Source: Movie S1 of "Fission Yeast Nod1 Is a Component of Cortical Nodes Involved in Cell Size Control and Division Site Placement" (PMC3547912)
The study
The authors examine proteins of the cortical nodes of Schizosaccharomyces pombe, rod-shaped cells that divide across the middle. Nodes are protein clusters that form a belt at the cell cortex in interphase and are considered precursors of the contractile ring used in cytokinesis. The authors delete genes for node proteins and follow the others by live imaging.

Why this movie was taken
To compare a node protein through division with and without Gef2, a Rho-guanine nucleotide exchange factor found in nodes. Left panel: wild-type; right panel (labelled gef2-): gef2Δ, gene deleted. Both express Blt1-GFP, shown in greyscale; Blt1 is a known component of interphase nodes and of the cytokinetic ring. Imaging was by wide-field fluorescence; the methods describe deconvolved, projected Z-sections. There are 15 frames, 5 min apart by the caption, with no clock seen in the frames viewed. Drawn lines mark the width of the node belt in selected cells, and arrows mark the site of ring assembly. Scale bar, per the caption, 5 µm.

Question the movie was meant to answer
Where does the Blt1-GFP ring form relative to the belt of nodes, and how does it behave afterwards, in each strain?

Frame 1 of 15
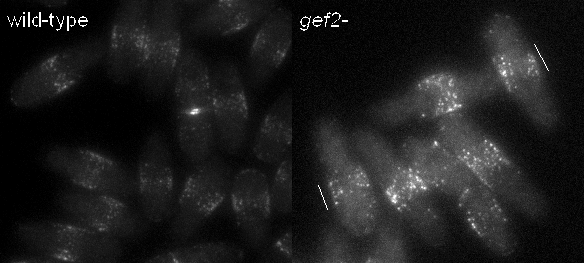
Fission yeast place their division plane by gathering proteins into cortical nodes around the cell middle, over the nucleus. From other work, the kinase Cdr2 organizes interphase nodes containing Mid1, Blt1 and Gef2, while Pom1 at the tips helps keep them medial. At mitotic entry, Mid1 helps recruit myosin II and the formin Cdc12. Actin filaments then link the nodes, and myosin pulls them together into a ring, which matures and constricts as the septum grows in behind it. Blt1-GFP stays with this machinery from belt to ring, so it can show whether losing Gef2 shifts where the nodes condense or how the ring behaves afterwards.

Most cells in both strains are still at the belt stage, with Blt1 in separate cortical puncta across a broad medial zone. One wild-type cell is further on: its Blt1 is concentrated in a short bar across the middle, narrower than the cell, so the ring is probably already constricting. The gef2Δ cells, including the two with marked belts, show nodes but no clear ring, so Blt1 can form a medial belt without Gef2. The mutants' stronger cytoplasmic haze might mean more Blt1 off the nodes, but display scaling could also produce it.

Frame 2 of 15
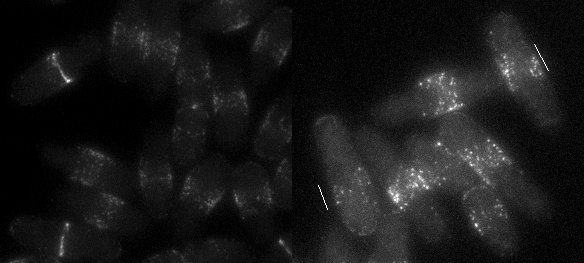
Two wild-type cells at the left have condensed their node belts into rings within a single five-minute interval. Scattered Blt1 puncta have become a thin line spanning the full cell width, within the zone the belt occupied. In other work, actin filaments growing from formin capture neighbouring nodes and myosin II pulls them together; that is probably what happened here, though the intermediate stages fell between frames. One line is slightly bent, so that ring may still be straightening.

In the wild-type cell that already had a short bar, Blt1 has shrunk to a faint spot between the daughters. This supports the earlier reading of a constricting ring, now almost closed. Dim nodes remain in both daughters.

The gef2Δ cells still hold open belts. The left marked cell's puncta look fewer and weaker while its outline is sharper, which may be a focus shift rather than node loss. This is not yet a delay, because these cells may simply not have entered mitosis.

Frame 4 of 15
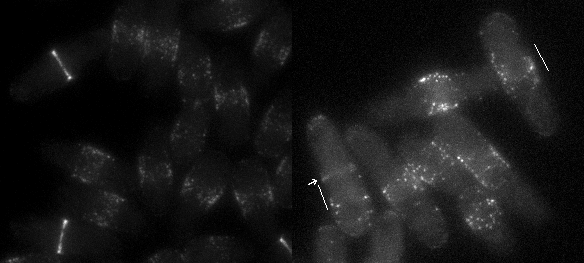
In the left marked gef2Δ cell, Blt1 now appears to be joining a ring outside its node belt. A faint line has formed across the cell at the arrow, just beyond the belt's edge and close to the cell's geometric middle, while bright puncta remain in the off-centre belt. This cell has therefore probably entered mitosis, and its persisting nodes fit a focus shift rather than node loss in frame 2. The ring may be built on actomyosin without fully gathering those nodes, with Blt1 joining from the cytoplasm or from only a few nodes. Weaker coupling of nodes to myosin without Gef2 is one possible cause, but the movie does not show it.

The other gef2Δ cells still have belts without a clear ring.

The two wild-type rings have stayed at full width, and the bent one has straightened. This suggests maturation before constriction. The closing wild-type ring's Blt1 spot has faded, consistent with completed closure.

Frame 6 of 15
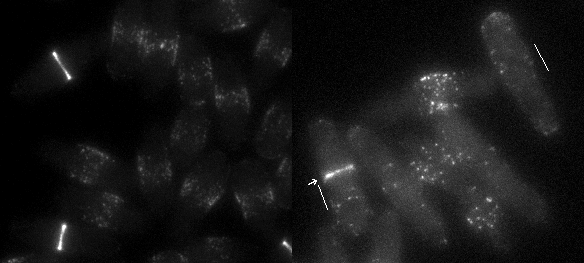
The marked left gef2Δ cell is loading Blt1 steadily into a ring outside its node belt. The faint line at the arrow has become a strong band across the cell, roughly four times brighter over ten minutes, confirming the earlier tentative reading. The off-centre puncta dim but do not all disappear, and no row of nodes is seen travelling to the ring. Blt1 may therefore arrive largely through the cytoplasm, although small node movements between frames could be missed. Gradual loading is not itself a mutant trait: both wild-type rings gain about half again as much Blt1 in the same ten minutes, and in other work Blt1 keeps joining rings in both strains (PMC6446504). What differs is how little the mutant ring starts with.

The other marked gef2Δ cell has lost most of its belt without making a ring, and so have two unmarked gef2Δ cells in the cluster. Blt1 is now diffuse, with some signal at the tips. Their nodes may be disassembling or dispersing, perhaps at mitotic entry, but a focus change could contribute: the upper gef2Δ neighbour now shows nodes across its face as well as its edges.

The lower wild-type ring has shortened by roughly a sixth over the ten minutes, so constriction has probably begun. The upper ring remains near full width, still maturing.

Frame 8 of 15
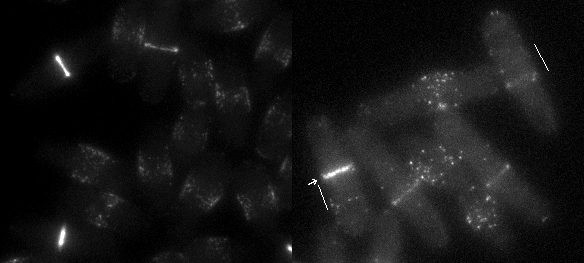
The marked upper gef2Δ cell, which had lost most of its belt, is now building a ring at the edge of its former node zone, where the outermost nodes had been. A diffuse Blt1 smear appeared first and then resolved into a faint line across the cell, supporting node dispersal at mitotic entry over a focus change. Two unmarked gef2Δ cells also gain faint rings from largely diffuse Blt1, with no bright nodes seen gathering beforehand; these too lie near one margin of the old belt rather than in its middle. Other proteins may therefore build the mutant ring first, with Blt1 joining gradually from the cytoplasm. In other work, myosin nodes do coalesce on time without Gef2 (PMC6446504). The left mutant ring is brighter and nearly full width, so it is probably maturing.

A wild-type cell at the top shows the contrast: its dense belt collapsed within five minutes into an uneven, kinked line in the middle of the belt zone, then straightened, as expected if actomyosin pulls Blt1-bearing nodes together.

Both older wild-type rings are now shortening. The upper has clearly begun constricting, and Blt1 appears concentrated in the shorter lower ring.

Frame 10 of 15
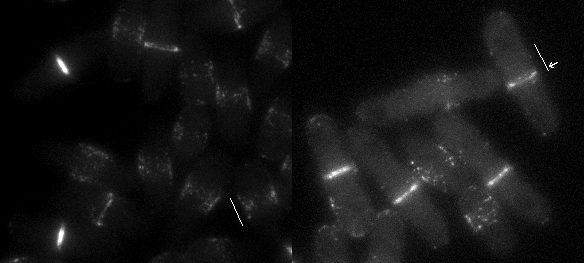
Blt1 keeps joining gef2Δ rings after they have formed. The two unmarked mutant rings went from faint to strong bands in ten minutes, mostly in the first five, while neighbouring belts kept their nodes. In the upper marked cell, Blt1 passed through a patchy stage, with clumps near both cell sides, before becoming a continuous line at the margin of the former belt. Some clusters may therefore be incorporated locally along with cytoplasmic Blt1.

The long gef2Δ neighbour has lost most of its nodes without a ring, perhaps on entering mitosis, though focus has shifted too.

Two more wild-type belts condensed within their own zones. The lower one went from puncta to an uneven line in five minutes, again fitting nodes being pulled together.

The upper wild-type ring continues constricting; the lower one changes little. About 30 minutes after first appearing, the left mutant ring's bright span is shorter by only about a fifth, whereas the upper wild-type ring had lost a quarter at the same age and now, ten minutes older, has lost over 40%. Constriction in this mutant cell is therefore slow or barely begun, though drifting focus could also dim the ring's ends, and one cell is not enough.

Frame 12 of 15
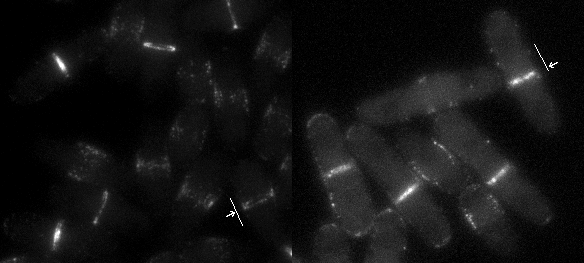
The marked wild-type cell has now pulled its nodes into a ring inside its own belt. Its Blt1 puncta condensed into a kinked line within five minutes, then became more even along the arrow. A wild-type neighbour is part-way there, with Blt1 in a crossband and nodes still at its sides, while two younger wild-type rings have straightened. All this fits actomyosin gathering and tightening Blt1-bearing nodes.

In the two constricting wild-type cells, Blt1 has dimmed and faint tails now extend from the bright core along the division plane. Some is probably staying on the new plasma membrane beside the septum as the ring moves inward; in other work Blt1 remains at the division site after constriction and leaves slowly (PMC6446504).

The upper marked gef2Δ ring is brighter but still clumpy, so Blt1 is probably still joining. The left ring, about 40 minutes after appearing, keeps some four-fifths of its first length, strengthening the hint of slow constriction; its dimming could be focus, because mutant nodes now show mainly at cell edges. The long mutant has lost nearly all its nodes. Small Blt1 clumps have appeared on its opposite sides, perhaps the first trace of a ring at one edge of the old belt.

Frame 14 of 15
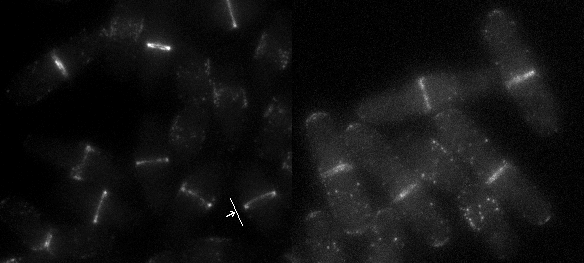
The long gef2Δ cell has now built a ring, supporting the guess that its node loss marked mitotic entry. The small Blt1 clumps on opposite cell sides became the ends of this ring: within five minutes a faint line joined them, then grew brighter and more even. The ring lies at one edge of the old belt, with almost all the former nodes to one side. Local clusters may seed the mutant ring while cytoplasmic Blt1 fills it, rather than a whole belt condensing.

In wild-type, two more belts have collapsed into bent or uneven lines within their own zones, and the part-way crossband has absorbed its side nodes into a straight ring. The upper ring has shortened and brightened roughly half an hour after condensing, repeating the earlier timing. The lower-left ring is almost closed. Blt1 puncta are reappearing on the cortex of daughters of both constricting cells, as expected if the ring releases nodes for the next cycle; in other work they spread from the new cell ends (PMC9467510).

The left gef2Δ ring still spans most of the cell about 50 minutes after appearing, further supporting slow constriction. Its dimming is unreliable, because mutant nodes are again drifting through focus.

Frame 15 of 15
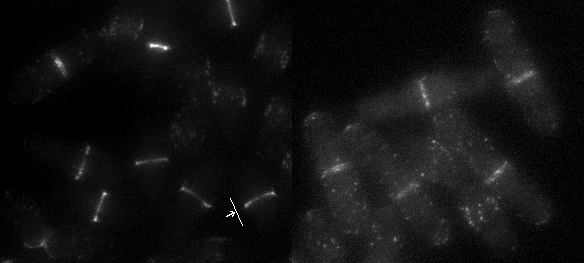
Wild-type cells are finishing what they started: the two most recently collapsed belts have tightened from bent, clumpy lines into full-width rings, fitting continued actomyosin pulling. The upper ring lost about a sixth of its length in five minutes, so constriction is well underway. In the lower-left cell, Blt1 has shrunk to a small spot with faint arms that curve along the facing ends of the two daughters, consistent with near-closure, separation of the daughters, and some Blt1 staying on the new membrane.

No gef2Δ ring has closed or come close. The left one still spans about four-fifths of its first length some 55 minutes after appearing, and the right unmarked one nearly nine-tenths after about 35, whereas the early wild-type rings had lost over 40% of theirs by 40 minutes. The mutant narrowing may be slow or partial constriction, or ring ends fading out of focus. Their general dimming exceeds the loss of cytoplasmic signal, so bleaching alone does not explain it; focus or Blt1 loss may.

Overall, wild-type belts condense into rings within their own zones, whereas mutant rings form at or beyond a belt edge, start faint, and constrict slowly. Gef2 probably helps couple nodes to ring assembly and supports timely constriction. In other work it helps bring Sid2 kinase to the division site, and its loss delays constriction by about ten minutes (PMC6446504); Rho signalling is another possible route, untested here.

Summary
Fission yeast hold Blt1 in a medial belt of cortical nodes through interphase, then move it to a contractile ring for division. In wild-type, two belts condensed within their own zones between 0 and 5 min, and others followed through about 65 min, usually passing from puncta through bent lines to rings within five to ten minutes. This fits actomyosin pulling nodes together, although actin and myosin were not imaged. The early rings stayed full width for 15 to 20 min, were clearly shortening by 20 to 30 min, and had lost over 40% of their length by 40 min; a later ring followed a similar schedule. As rings closed, Blt1 tails stayed along the division plane and puncta reappeared in the daughters.

Cells without Gef2 still formed belts, but built rings at or beyond a belt edge: the left marked cell from 15 min, the upper from 30 to 35 min, and a long cell from about 55 to 60 min. These rings began faint and brightened over ten minutes or more, some Blt1 probably coming from the cytoplasm and some from local clusters. Wild-type rings also keep gaining Blt1, but start from a gathered belt. No mutant ring had closed by 70 min.

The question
Wild-type Blt1 rings form inside the node belt, as frames 1, 2, 8 and 12 show, including the marked cell at 12. In gef2Δ, the left ring forms clearly outside its belt (frame 4), with nodes still in the belt; the upper marked ring (frame 8) and the long cell's ring (frame 14) form at the belt's edge. Wild-type rings mature for roughly 20 to 25 min and then shorten quickly. The left mutant ring's bright span shortens by only about a fifth in 55 min (frame 15).

The movie answers ring position well for these cells, but overlapping neighbours blur the other mutants. Slow or delayed constriction is supported, and other work measured a delay of about ten minutes (PMC6446504), but the movie ends before mutant closure, and mutant focus drifts.

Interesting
1. The left gef2Δ belt lies well off-centre while its ring lies near the geometric middle, but in the upper marked cell belt and ring lie about equally far from the middle, on opposite sides. Returning to the cell middle therefore does not explain every displaced ring; another cue, such as the nucleus, may set it. I am fairly sure of the geometry, unsure of the cause. Test: image Blt1 with nuclear and Mid1 markers, and displace nuclei.

2. The left gef2Δ cell keeps some nodes while Blt1 fills its ring (frames 4 to 8). These nodes may be poorly coupled to myosin, or Blt1 may exchange through the cytoplasm; myosin nodes are reported to coalesce on time without Gef2 (PMC6446504), so Blt1 and myosin may part company here. Confidence is moderate. Test: photobleach or photoconvert belt Blt1, and image nodes with myosin II every few seconds.

3. In constricting wild-type cells, Blt1 dims and leaves tails along the division plane (frame 12), later arms along the new daughter ends (frame 15), while puncta reappear in the daughters (frames 14 and 15). This fits Blt1 staying on new membrane and then seeding the next cycle's nodes, as described in other work (PMC9467510), though no node is followed leaving the ring. Confidence is moderate. Test: faster three-dimensional imaging with membrane and myosin markers.

